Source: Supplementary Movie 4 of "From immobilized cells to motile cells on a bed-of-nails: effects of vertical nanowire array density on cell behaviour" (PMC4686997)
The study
The authors culture L929 mouse fibroblasts on arrays of vertical gallium phosphide (GaP) nanowires, 80 nm in diameter and about 4 µm long, randomly placed at average densities of 0.1, 1 or 4 per µm², or on flat polystyrene or GaP controls. They examine migration, division and morphology.

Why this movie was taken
It is one of a set of time-lapse movies of the different substrates. The printed label gives 1 nanowire per µm², 4 µm long. Imaging is label-free phase holographic microscopy (633 nm laser), in a single panel; brighter generally means optically thicker. There is no fluorescent marker. Green dots appear to mark the tracked centre of each cell and green lines its path so far. The published analysis subtracts average sample drift; whether the drawn tracks are corrected is not stated. Images were saved every 5 min; the printed clock (hh:mm) runs from 00:00 to 11:10 in the usable frames. The scale bar length is not given; cells are about 25 µm across.

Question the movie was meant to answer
How do individual fibroblasts behave over time on a substrate of this nanowire density, and how much, if at all, do they change position?

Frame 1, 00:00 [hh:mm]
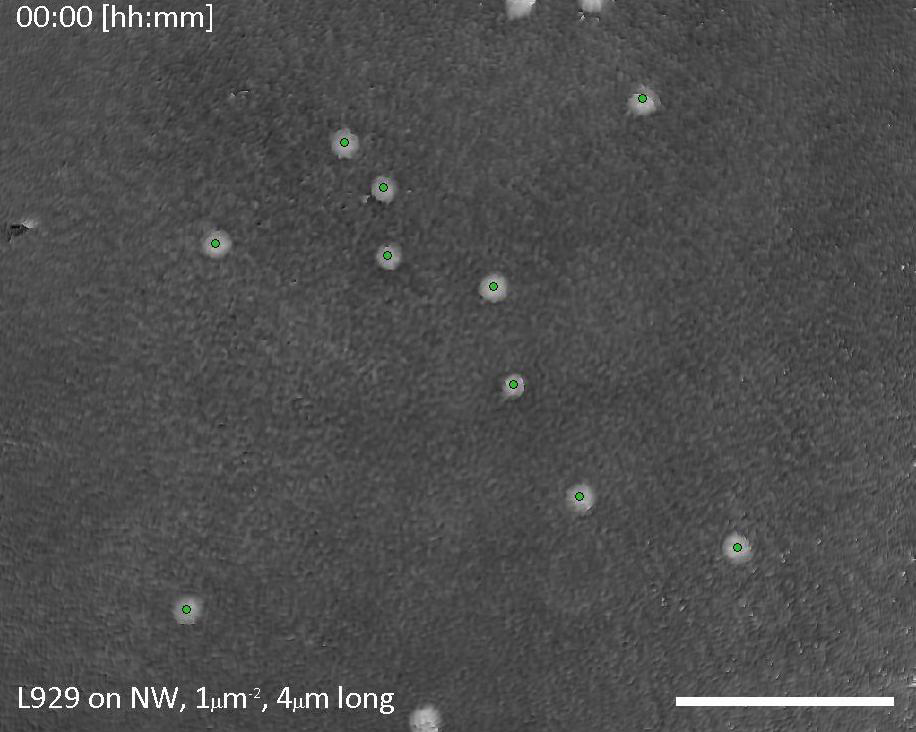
L929 fibroblasts are adherent cells that normally crawl by pushing out an actin-rich lamellipodium, gripping the substrate through integrin adhesions, pulling forward with actomyosin and releasing the rear. Here they must do this on a bed of upright nanowires. At 1 per µm², a 25 µm cell covers roughly 500 of them, each 4 µm tall, so its membrane may either wrap down around the wires to the floor or rest on their tips. Which it does should determine where adhesions form, and whether the wires pin the cell or deny it enough surface to spread. The movie tests this through displacement: a cell that builds a stable front should leave a lengthening track, while an anchored one should stay put.

At the start, the ten tracked fibroblasts are compact, nearly circular and optically thick, with no broad lamella or elongated tail, so none has a visible front-rear axis. They sit mostly as single cells, so neighbours should constrain them little. Rounding fits cells that have not spread, probably because they were recently seeded or because the wires limit spreading; mitotic rounding of all ten at once is unlikely. One frame cannot separate these, nor show viability or how the membrane meets the wires, which are not resolved.

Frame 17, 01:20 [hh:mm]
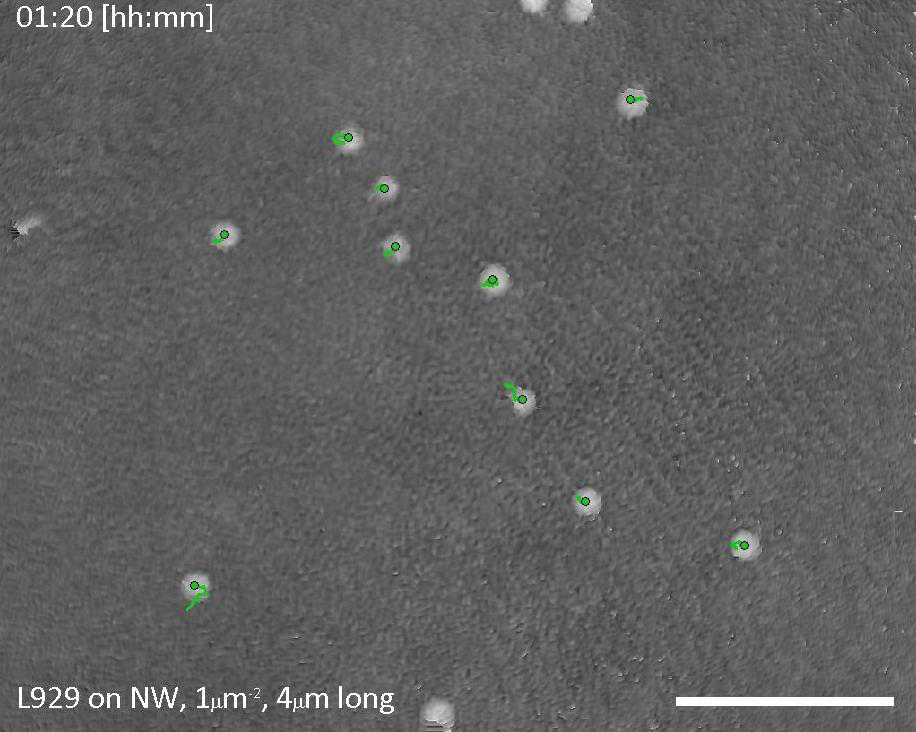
The fibroblasts shift their positions without spreading or polarising, so they are mobile but not yet crawling in the usual way. Over 80 minutes no tracked cell ends more than about one cell diameter from its start. All ten remain round and thick, without a broad lamella or trailing tail, and none divides. The longest mover, nearest the lower left, makes most of its advance in the first 25 minutes, then curves back. The cell in the middle of the group shifts mainly between 15 and 40 minutes, then slows.

Many cells share a small rightward component that may be sample drift, but the upper-right cell goes the opposite way, so drift cannot explain everything. Short bursts and reversals fit weak, transient adhesions or cortical contractions that reposition the body without a stable front. Passive rocking on the wires is also possible. Persistent rounding does not yet point to the wires: in the companion movie on flat polystyrene, L929 cells also remain compact at this clock time. Recent seeding is therefore still a good explanation, while mitotic rounding of all ten becomes less likely.

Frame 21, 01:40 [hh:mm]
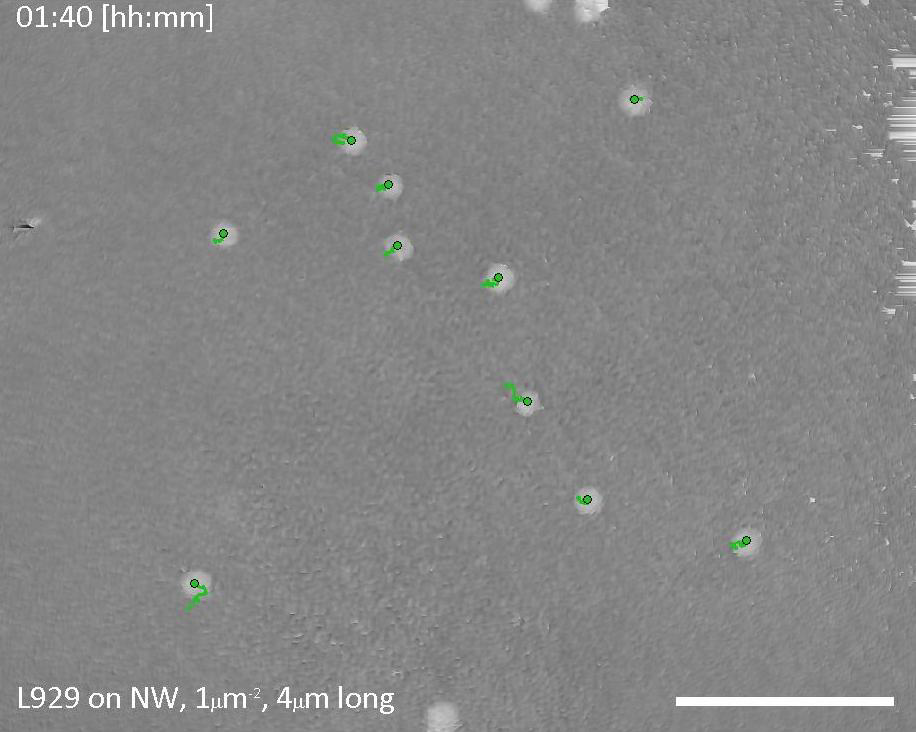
The fibroblasts stay almost in place over these 20 minutes: no tracked cell moves more than about a quarter of its own diameter. All ten remain compact, with no broad lamella, tail or division. Their lower contrast comes with a field-wide change in the phase background, so it is not evidence that they are flattening.

Most cells make a small rightward shift, and untracked cells at the top and bottom edges do much the same, which strengthens the case for sample drift. The upper-right cell, which had moved the opposite way, now retraces part of its path and ends nearer its start. Once a shared shift is allowed for, only a few micrometres of individual movement remain, close to what tracking a round cell's centre can resolve. Fluctuating cortical tension or short-lived adhesions could produce this jitter, but neither is visible. The lack of sustained travel fits cells held locally by the wires, or cells too poorly spread to generate directed traction; the movie cannot yet distinguish these.

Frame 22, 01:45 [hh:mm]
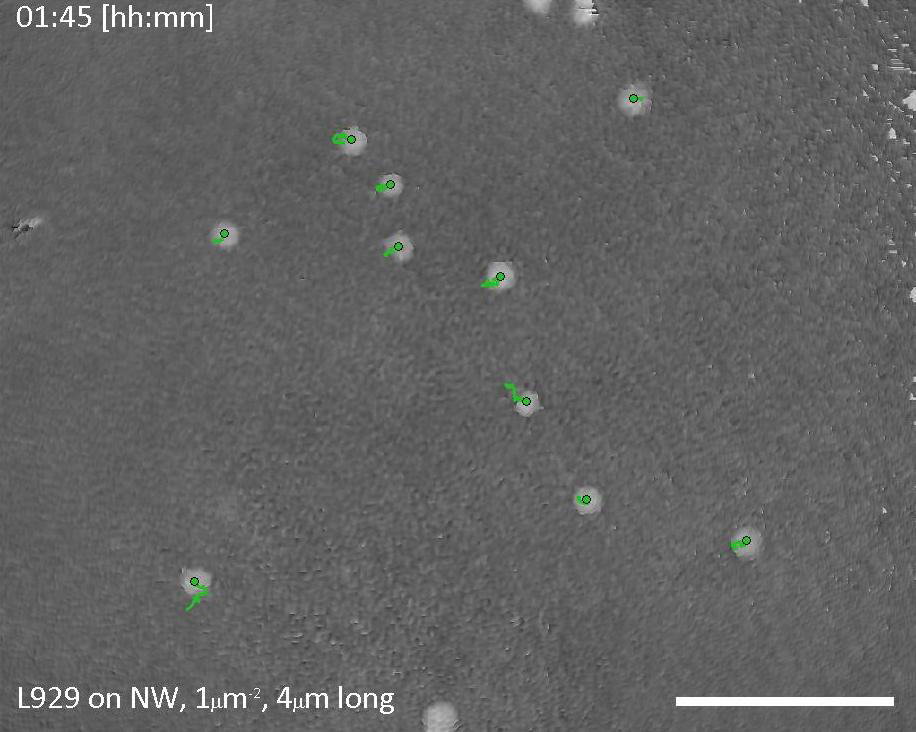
The fibroblasts do not visibly change over these five minutes. All ten stay round and thick, with no lamella, tail or division, and no tracked centre moves more than about 2 µm, taking a cell as 25 µm across. The shifts are within tracking error and no longer share a direction: a few upper cells edge right, others edge slightly left, and the lower-left cell edges upward. Over this step there is therefore no clear common drift, and no cell crawling either.

The cells stand out more clearly again as the background darkens across the field, which supports reading their earlier faintness as a phase offset, not flattening. A crawling fibroblast can also move only a micrometre or two in five minutes, so this short stillness does not show that the wires hold the cells. The more telling sign is that none has developed the polarised shape that sustained crawling would need.

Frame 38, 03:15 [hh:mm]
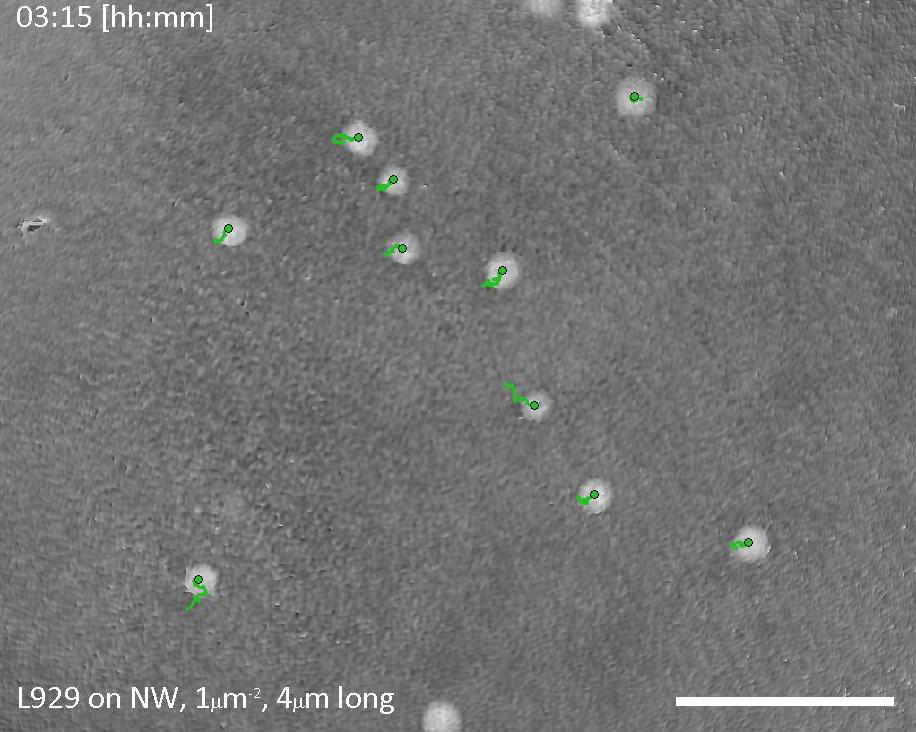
The fibroblasts broaden slightly and are carried along, but do not crawl: 90 minutes displaces even the fastest by only about 7 µm, roughly a third of a cell diameter, and the upper-right cell by about 1 µm. The mid-field cell and the one below it move furthest, in slow increments without a burst. Most cells share a rightward shift of a few micrometres, and so does debris at the field's edge that cannot move by itself, so much of this is drift. Differences in distance and direction leave only slight individual movement.

All ten tracked cells remain round and unpolarised, yet each widens, typically by about 15%. This could be swelling, settling among the wires or early spreading, though background changes blur the edge. An untracked cell cut off by the top edge goes further, becoming broad and faint between about 02:20 and 03:15, so flattening is probably possible on this substrate. More than three hours of rounding without a division effectively rules out mitosis as the common cause. It does not exclude a normal delay after seeding, because most L929 cells on the companion flat polystyrene are also still compact at this time. Without a lamella, the cells probably cannot organise directed traction, and wires may also hold the membrane locally. Viability remains unmeasured.

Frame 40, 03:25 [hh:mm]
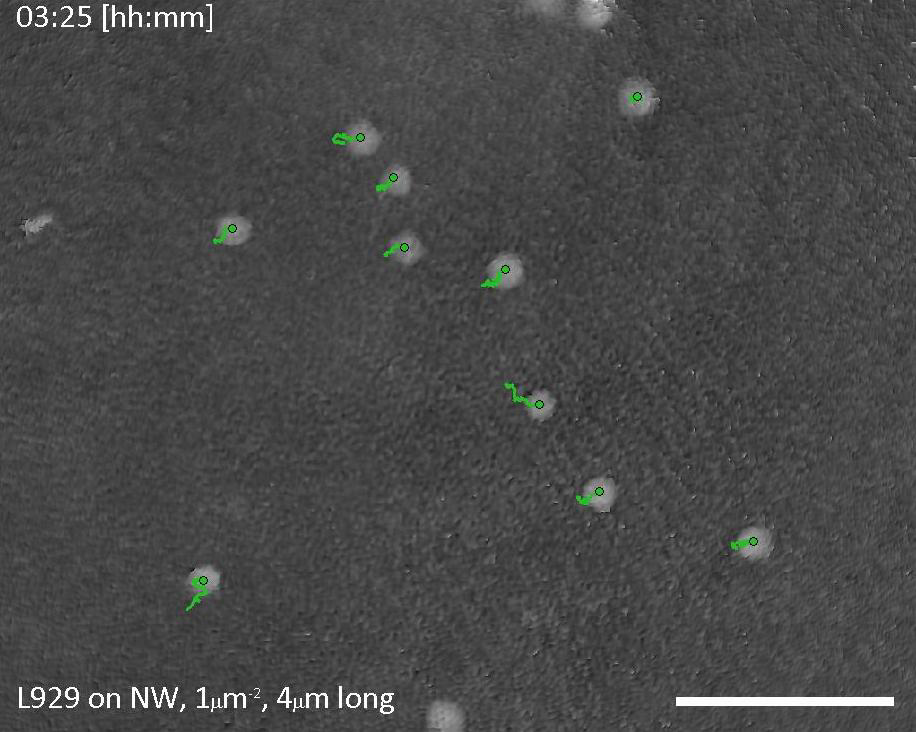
The fibroblasts do not crawl or spread over these ten minutes; they are probably being carried together by the sample. Nine of the ten tracked cells end slightly to the right, by at most about 4 µm, and most of that shift comes in the first five minutes. The untracked cell at the bottom edge and debris at the field's edge also shift slightly right. Separated cells would be unlikely to produce such matched steps by their own traction, and debris has none, so the drawn tracks probably still contain drift, and much of the slow rightward creep described earlier may be passive too. The lower cells move slightly more than the upper ones, which could reflect a small rotation or weak individual motion.

All ten cells stay round, with no lamella, tail or division. They dim together with the background, so this is not evidence of thinning. The slight widening seen by 03:15 has not progressed into spreading, leaving the cells without a visible front to direct traction.

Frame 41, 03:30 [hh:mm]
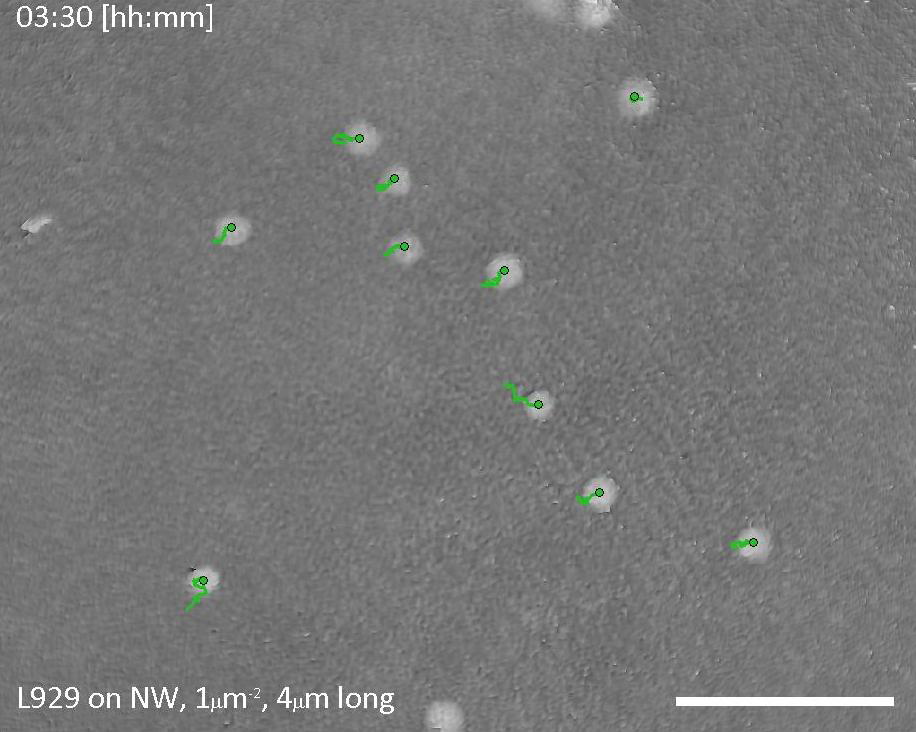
The fibroblasts stay where they are over these five minutes and show no crawling or spreading. Nine of the ten tracked centres move by about 1 µm or less, in mixed directions. The upper-right cell's centre steps about 2 µm left, but its body barely moves, so this is probably uncertainty in locating the middle of a round cell and not traction.

The shared rightward shift seen up to 03:25 has paused, and the cells do not spring back. That fits intermittent sample drift with the cells resting on or attached to the wires, though it does not tell pinning from weak adhesion. All ten remain compact, without a lamella, tail or division. They brighten along with the whole background, so they have not thickened. Five minutes is too short to exclude slow crawling, but the cells still show no polarity from which it could start.

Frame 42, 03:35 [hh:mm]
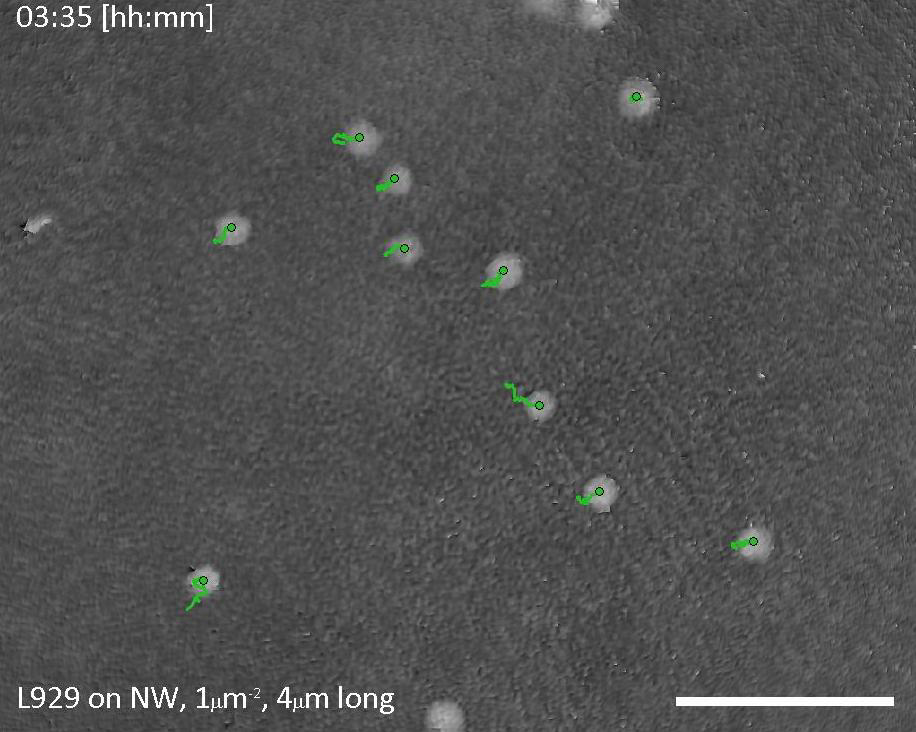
The fibroblasts remain stationary and unpolarised, with no sign that any has begun to crawl. All ten stay compact, without a lamella, tail or division, and no tracked centre moves more than about 1.5 µm. The largest shifts are the upper-right cell's small step back to the right and a similar downward step by the lowest of the three clustered upper cells.

The upper-right cell recovers most of its previous leftward step while its body again hardly moves, which supports reading that step as uncertainty in locating its centre. Small cortical fluctuations could contribute, but they cannot be separated from this error. The shared rightward shift has not resumed, so drift is negligible over this step. The background darkens across the field, so the cells' sharper contrast does not indicate thickening or rounding up. Stillness continues to fit either wire-held membrane or adhesion too weak for spreading.

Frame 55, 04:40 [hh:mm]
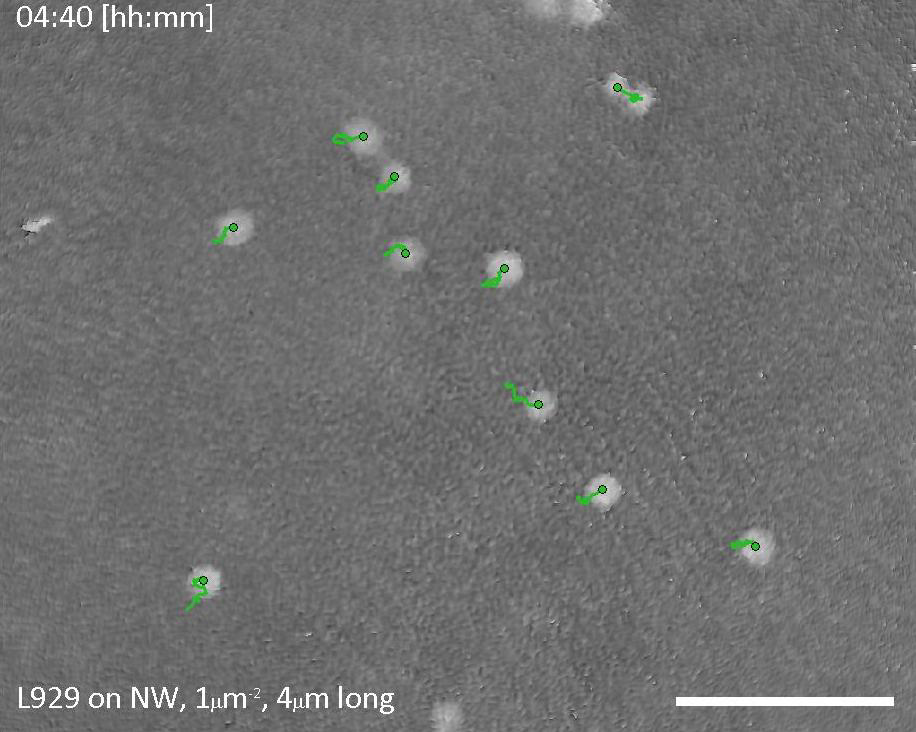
The upper-right fibroblast has probably begun to divide, the first likely division here. It is still a single round body at 04:30, but by 04:40 it has two thick lobes with a waist between them. That speed fits cytokinesis, in which an actomyosin ring pinches the cell between separated chromosome sets. A large bleb, or a loose cell landing beside it, is less likely but possible: one lobe stays near the original centre and the chromosomes are not visible. The track's jump of about 13 µm follows one lobe, so it should not be read as crawling.

If this is division, the cell is alive and the wires do not block cleavage, although its earlier roundness could not have revealed when mitosis began. Daughters of adherent cells usually respread after dividing, so whether these do will test how far the wires limit spreading. The other nine stay round, moving by only about 3 µm or less in mixed directions.

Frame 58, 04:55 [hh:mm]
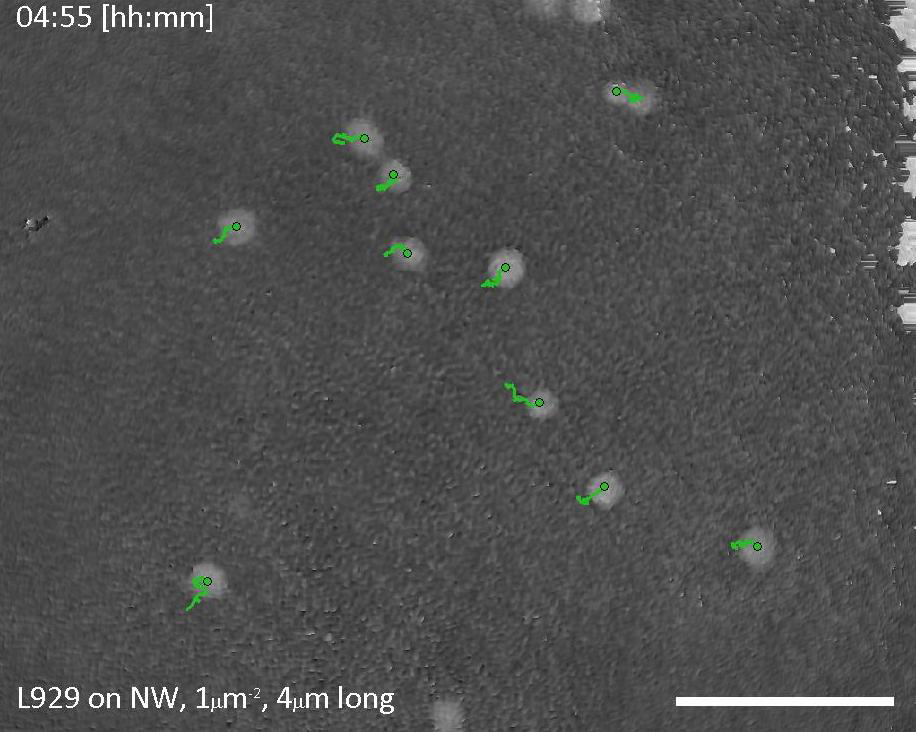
The upper-right fibroblast remains a joined, two-lobed body, but it now looks less like a textbook division. If a cleavage furrow were at work, the lobes should be similar in size and then move apart or begin to respread. Instead the left lobe is clearly smaller, while the right one stays about as wide as the neighbouring whole cells, and their centres do not separate further over 15 minutes. Unequal cytokinesis with a persistent bridge is still possible, but a large bleb, driven by cortical pressure, or a small cell or fragment stuck alongside deserves more weight than I gave it at 04:40. The tracked point still follows the small lobe, and brightness is no guide to its thickness because the phase background is unstable.

The other nine fibroblasts stay round and unpolarised. Most shift slightly rightward, the lower-left cell furthest at about 3 µm, so drift remains likely and none shows crawling.

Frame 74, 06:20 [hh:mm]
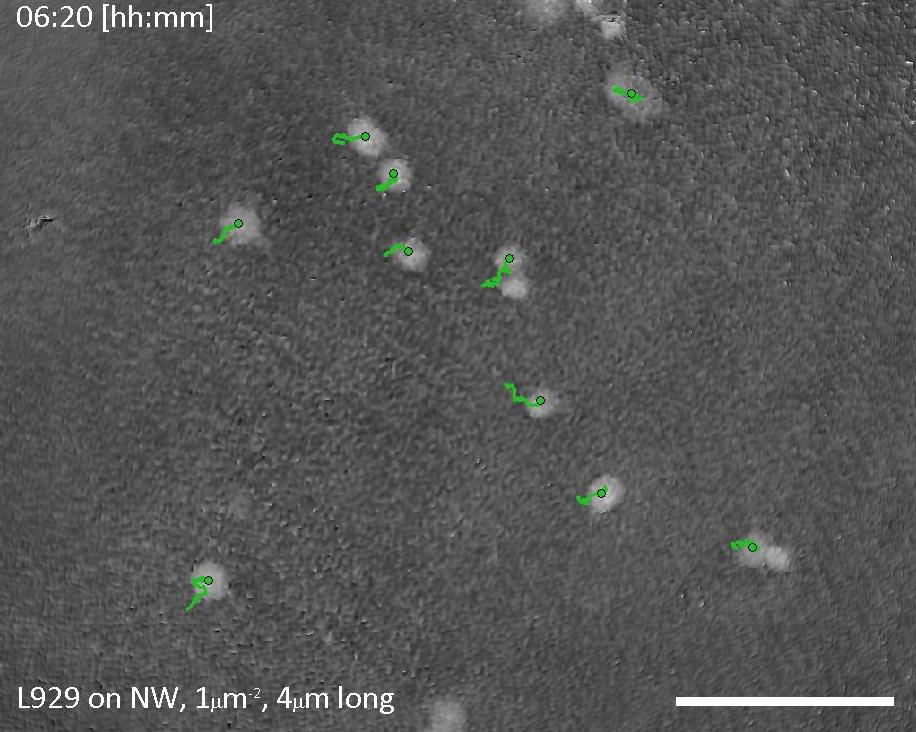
At least one fibroblast now probably divides. The cell right of the central group, single at 05:20, becomes two touching bodies of similar size by 05:35, each smaller than the parent, as cleavage predicts. The pair then pivots but stays in contact and rounded for 45 minutes, so the presumed daughters have not respread. The lower-right cell follows between 06:05 and 06:20, though its unequal lobes make that call weaker.

The upper-right cell instead loses its two lobes by 05:10 and remains one oval body, wider and fainter than its neighbours in the same frames, so it has probably flattened. The furrow may have regressed, leaving a binucleate cell; impaired division has been reported for fibroblasts on nanowires in other work. A retracted bleb, or daughters respreading in contact, also fits. The merging makes the stuck fragment suggested at 04:55 less likely.

These events suggest that several cells are alive. Elsewhere, tracked centres shift by about 5 µm or less, and no cell crawls.

